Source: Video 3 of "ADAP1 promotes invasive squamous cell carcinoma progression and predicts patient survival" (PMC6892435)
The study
The authors study ADAP1, a GTPase-activating protein for the small GTPase ARF6, in squamous cell carcinoma, using mouse tumours, human cancer cells and cultured primary mouse keratinocytes. In culture they use a doxycycline-inducible lentiviral system to test what raised ADAP1 does to cell behaviour.

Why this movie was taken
It is the automated tracking version of a live-cell movie (Video 1) of control cells: primary mouse keratinocytes in a culture dish carrying the inducible vectors without ADAP1, so doxycycline induces only a nuclear red fluorescent protein (NLS-mRFP). Single panel. The tracking uses the NLS-mRFP signal, so bright white objects should be labelled nuclei; cell bodies are not shown. Coloured lines are cell tracks. Magenta circles appear to mark objects detected by the software; neither their meaning nor the track colour code is stated. Fine white speckle, densest near the right edge, is not explained and may be background. No frame interval, total duration or scale bar is given for this movie.

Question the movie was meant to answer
How do control keratinocytes move in culture, how far and how fast, as a baseline for comparison with cells overexpressing ADAP1?

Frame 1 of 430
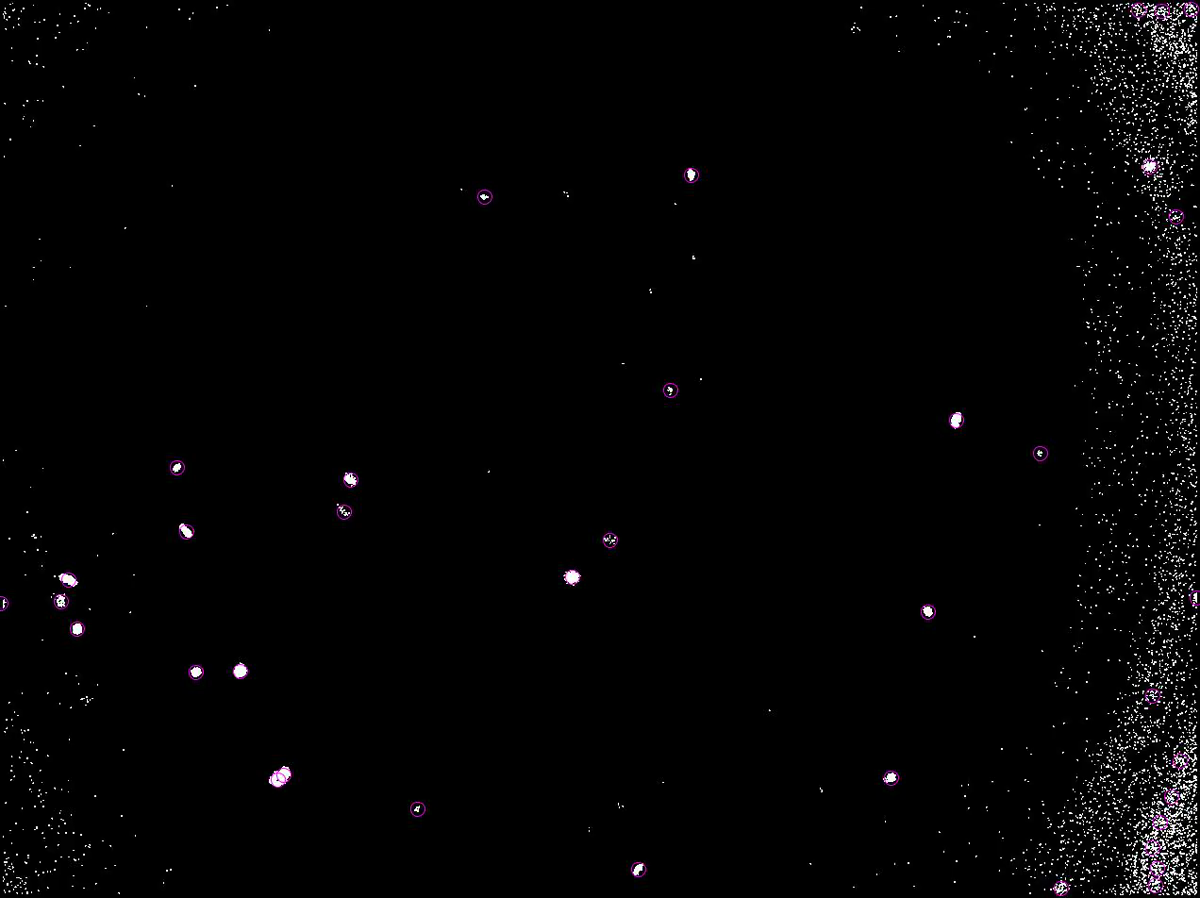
These are primary mouse keratinocytes, the epithelial cells of the epidermis, sparsely spread on a dish and seen only through their nuclei. Doxycycline drives expression of mRFP carrying a nuclear localisation signal, which importins carry into the nucleus, so each bright body reports where a cell is but not its lamellipodia, adhesions or contacts. In other work, isolated keratinocytes crawl by Rac-driven actin protrusion at the front, integrin adhesion and myosin contraction at the rear, with the nucleus carried along. ARF6 supports this by recycling integrins and membrane to the surface, and GTPase-activating proteins such as ADAP1 switch it to its GDP-bound form. These controls lack added ADAP1, so their movement sets the baseline.

At the start, roughly fifteen nuclei are clearly labelled. The raw recording of the same field (Video 1, one frame per 5 minutes, 1.70 mm wide) shows that they belong to a minority, probably about one cell in six, so an apparently lone nucleus often has unlabelled neighbours. One apparent touching pair, at the lower left, is a single well-spread cell with one large oval nucleus, which the software marked twice. Several nuclei are only grainy and partial, probably because they express little reporter and fall near the detection threshold. The edge speckle coincides with background haze, so detections there may not be cells. No tracks exist yet, so motility cannot be judged.

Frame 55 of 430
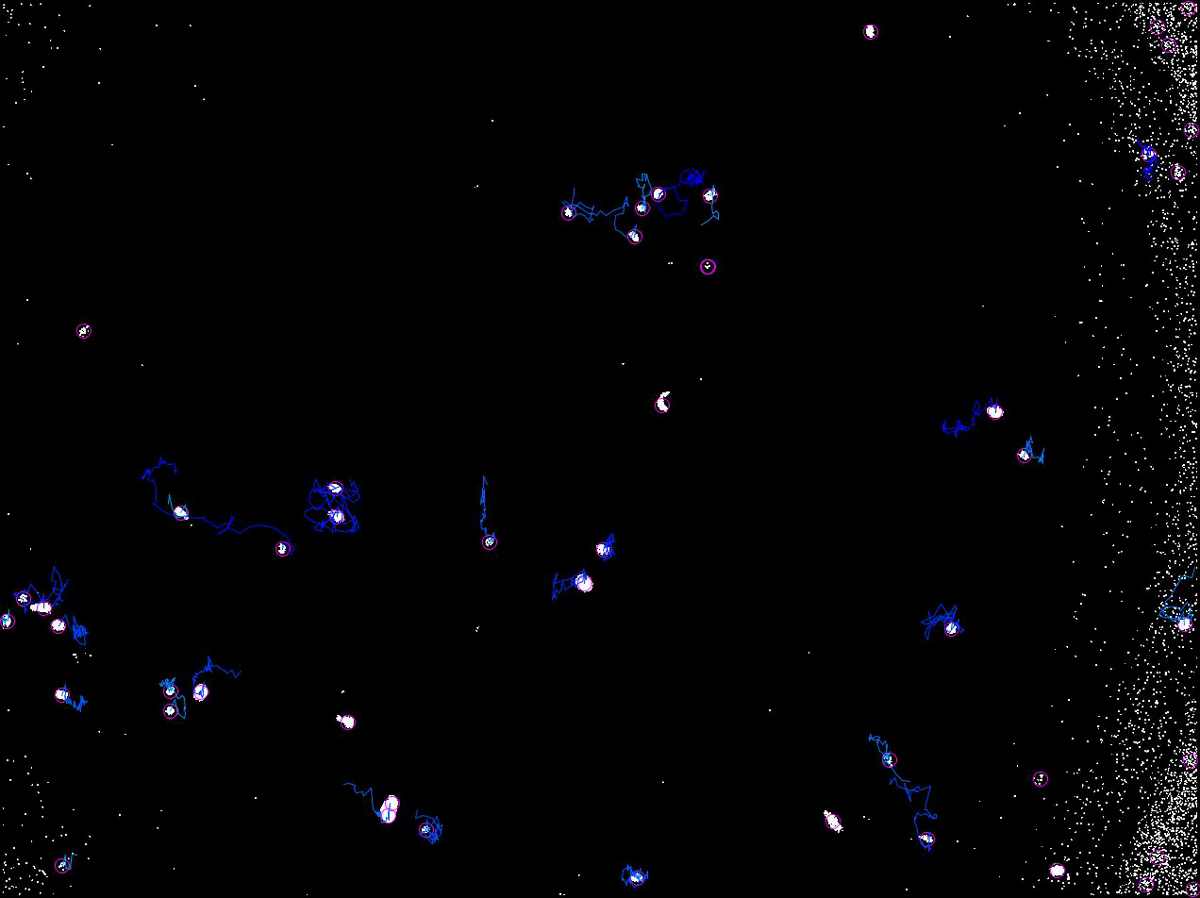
The control keratinocytes are actively crawling without added ADAP1, but most turn back often and cover little net ground, as expected when protrusions compete and polarity is short-lived. One cell on the left makes a much longer, straighter run beside a brighter neighbour; the two nuclei stay distinguishable, so this is one cell's path. The neighbour then jumps back more than 80 µm within five minutes. In the raw recording it was stretched on a long tail anchored behind it, so the jump is probably elastic recoil when its front let go, not crawling. Another pair circles within a small patch, suggesting that cell–cell adhesion couples their crawling into rotation, with unlabelled cells in the same cluster.

Two cells divide. At the lower right, a cell rounds up and gives two daughters that move more than 100 µm apart in opposite directions within about an hour of rounding. At the lower left, one cell is replaced by two small rounded daughters that separate more slowly. Rounding is visible only in the raw recording; here one nucleus simply becomes two. Elsewhere, grainy nuclei become solid and new ones appear, probably as doxycycline-induced NLS-mRFP accumulates past the detection threshold, so rising counts need not mean proliferation alone.

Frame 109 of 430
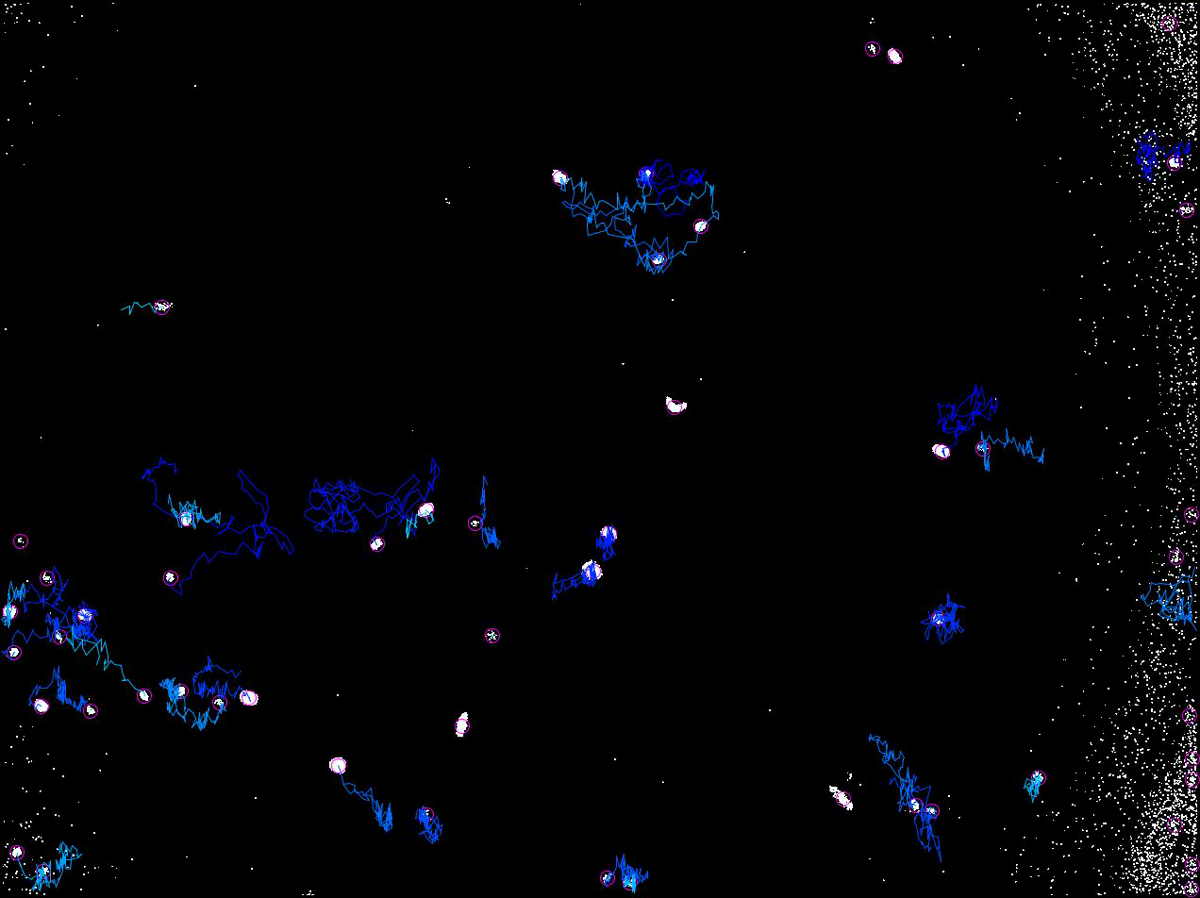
The control keratinocytes keep crawling but still mostly recross their own ground, consistent with polarity that is repeatedly lost and rebuilt. The long runner on the left doubles back, returns, then heads down and to the left, so its earlier straight run was not lasting persistence. The circling pair stops orbiting and moves off sideways together; its nuclei then draw apart, meet and separate again. The cells were probably coupled by dynamic, cadherin-based contacts that loosened, though junctions are not visible.

In the centre, one of two neighbouring cells tries to divide and fails. Its nuclear signal swells to fill a rounded cell for about an hour (around frames 88–100), as expected when the nuclear envelope breaks down and frees NLS-mRFP. In the raw recording it then flattens again as one cell and re-forms a single broad nuclear mass, probably by mitotic slippage or failed cytokinesis, which would leave it polyploid. The two daughters at the lower right come back together, so their separation was not lasting dispersal.

In the lower-left group, one cell breaks outward while others stay local. One brightly labelled cell left of centre below, binucleate in the raw recording, travels rightward, then stalls, yet carries no track. The drawn tracks therefore miss some directed movement.

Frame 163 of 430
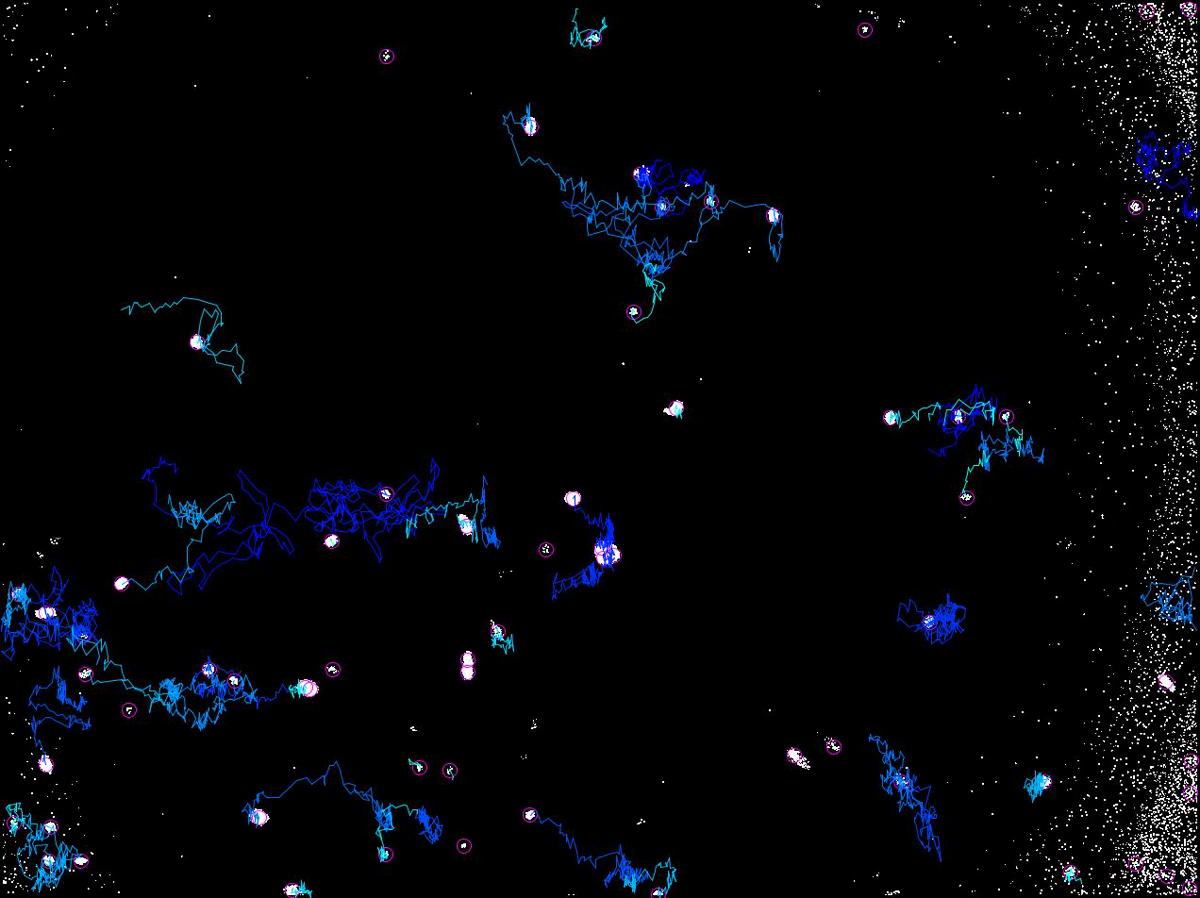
Some control keratinocytes now spread out in bursts. Around the upper group, cells leave in different directions: one runs up and left, then stalls, another goes right, turns down and partly returns, and a third moves downward. This fits contact inhibition of locomotion, with cells repolarising away from neighbours, but unlinked random runs could look the same. A fourth cell there stays put; in the raw recording it is shrunken and blebbing, then round, so it is probably dying rather than resting. A cell at the lower left likewise runs left, then slows.

The long runner again retraces its old route rightward, while a brighter neighbour later moves to the end it left. Migrating keratinocytes are known to leave laminin-332 on their trails (PMC3341393), so the cells may be reusing matrix, though matrix is not visible. In the centre, one cell breaks away late from the cell that failed to divide, which is now very broad and flat with a lumpy, many-lobed nuclear mass.

On the right, one cell rounds up, its signal filling the whole body, and divides into a pair that quickly separates in opposite directions; a dimmer neighbour divides soon after. An untracked cell exits at the top, and others barely move, so the baseline is heterogeneous.

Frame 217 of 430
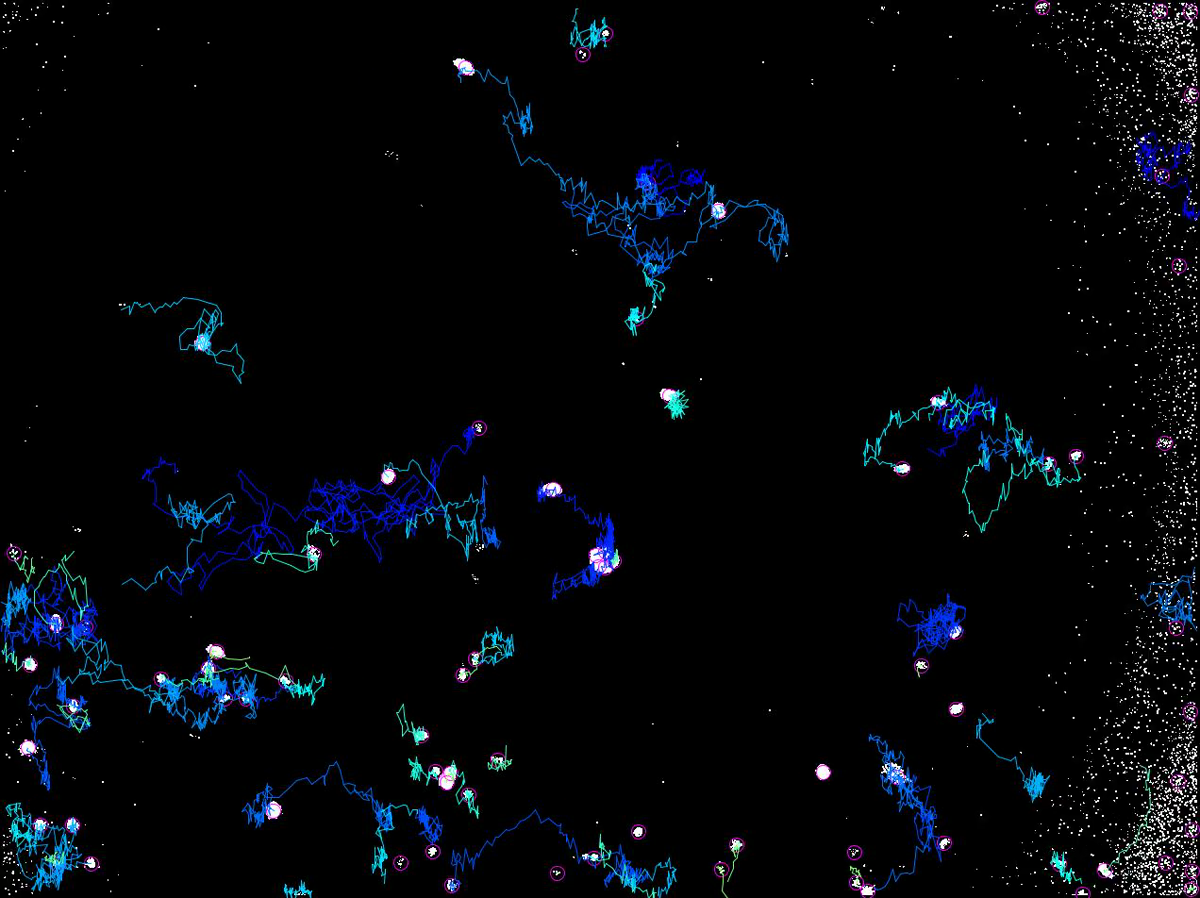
The control keratinocytes keep alternating pauses with short directed runs, and several now stop crawling to divide. In the upper group, the cell that stalled resumes its run up and left, while the one that went right retraces its way back and ends as a rounded ball, probably entering mitosis. On the right, a cell loops downward and then rejoins the cluster. These returns weaken the idea that contact inhibition drives lasting dispersal; random repolarisation or reused matrix would also fit.

On the left, a bright cell lingers, then makes a quick dash up and left, probably because one protrusion briefly wins over its competitors. Another is drawn rapidly leftward into its group, but this is not a crawling run: in the raw recording it pulls in from a long spindle to a ball between its thinned ends, then cleaves into two daughters by about frame 206. A lower-centre cell also rounds and divides, and another completes a long arc, so some control cells do hold direction for longer.

The bright double nucleus, two nuclei in one cell, moves downward, tilting but staying together, without its own track. In the upper group the blebbing cell loses its nuclear label while its pale, round body remains, as in cell death; other nuclei there dim but their cells persist, so reporter level also lowers counts.

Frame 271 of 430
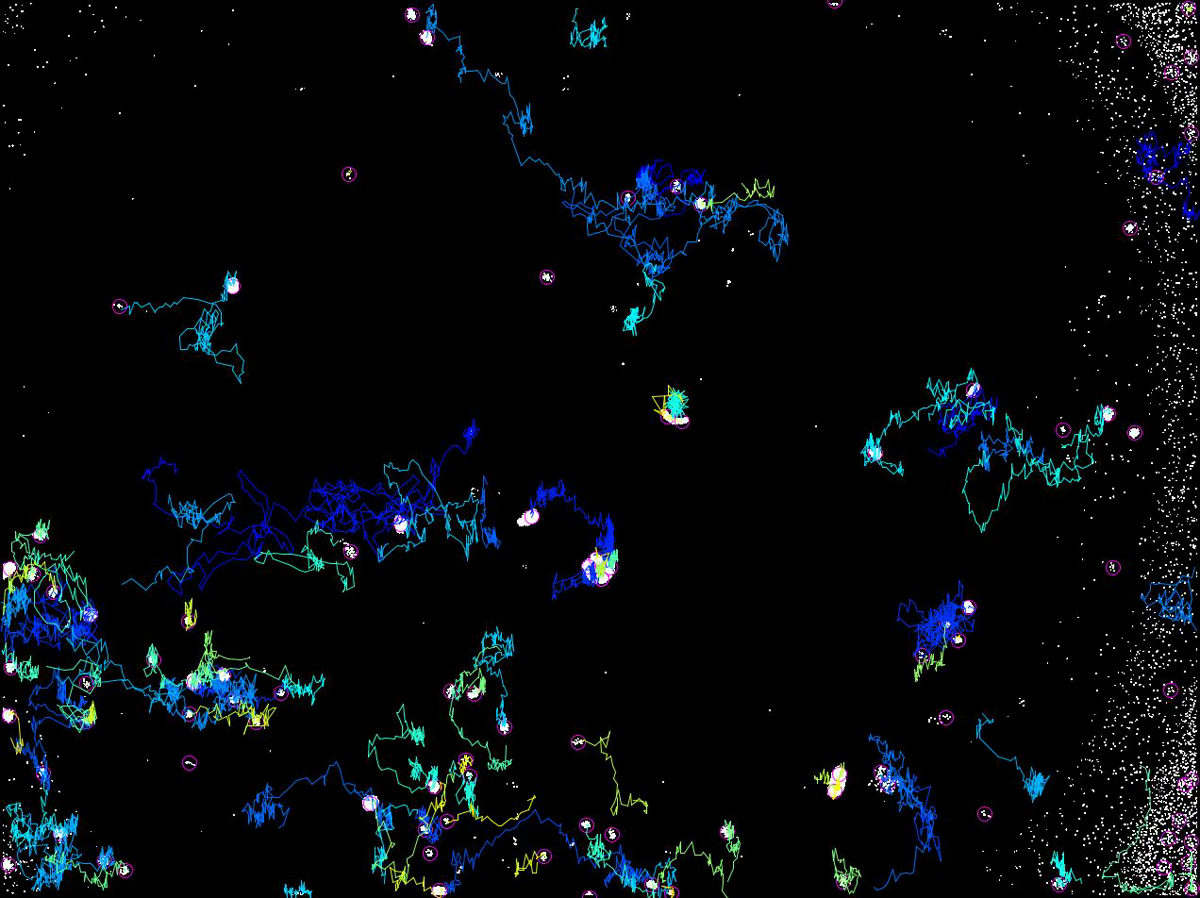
The control keratinocytes now crowd the lower half, through division as well as local crawling, while a few still make short, fast excursions. The lower-centre cells spread upward and leftward as several new tracks begin. One pauses, dashes upward between close neighbours' paths, then stalls again, the same pattern of brief polarity followed by loss of direction. At the upper left, a cell that had been milling about darts upward and then holds its place.

The upper runner reaches the top edge, rounds up and divides, and two nuclei lie side by side there by the end. In the group it left, the rounded cell has split in two, and one daughter, newly tracked, later moves leftward to join its neighbours. The binucleate cell of the lower centre also rounds up for more than an hour and then gives two separate daughters, so a cell with two nuclei can still divide here. The central many-lobed cell barely advances, and its former partner stays apart.

At the lower right, one bright nucleus lengthens and appears two-lobed almost in place. In the raw recording its cell had drawn in and then re-spread as a narrow body beside a large vacuole-like sphere, its nucleus intact throughout, so this is reshaping and not division. Many new tracks may be restarted links rather than new cells, which would make single-cell runs look shorter.

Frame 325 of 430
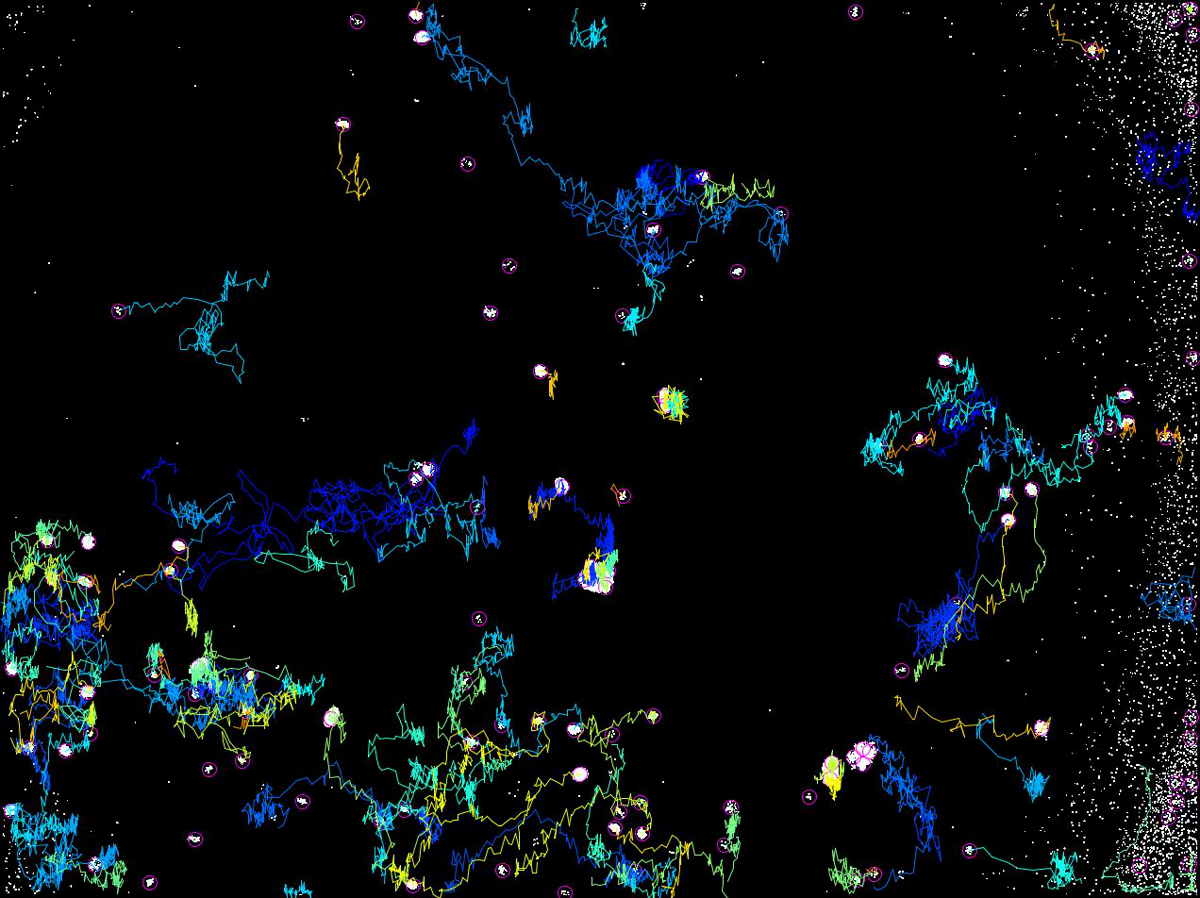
The control keratinocytes are making longer directed runs, though most still end in a stall or return. On the right, two cells leave the same group and travel up side by side on near-parallel paths, and a third labelled cell from that group follows them up and ends beside them. The raw recording often shows gaps between their bodies, so a shared matrix trail or a common cue could explain this as well as contact-coupled polarity. Other cells cross the lower centre up and right, or run rightward at the lower right, so persistent crawling does not require added ADAP1.

On the left, a large elongated nucleus moves up and right, lingers as a rounded cell held between thin tails, and by the end is replaced by two adjacent nuclei. This is a division: the reporter fills the ball before it cleaves. The lower-right two-lobed nucleus stays together in place.

One of the upper runner's two daughters backs down the old route, then returns to its sister at the top edge. An upper-left bright cell drifts right and drops out of detection; in the raw recording it rounds up and then turns into a pale, unlabelled ball that persists. It has probably died and leaked its NLS-mRFP, so its track ends with the cell, not with a pause.

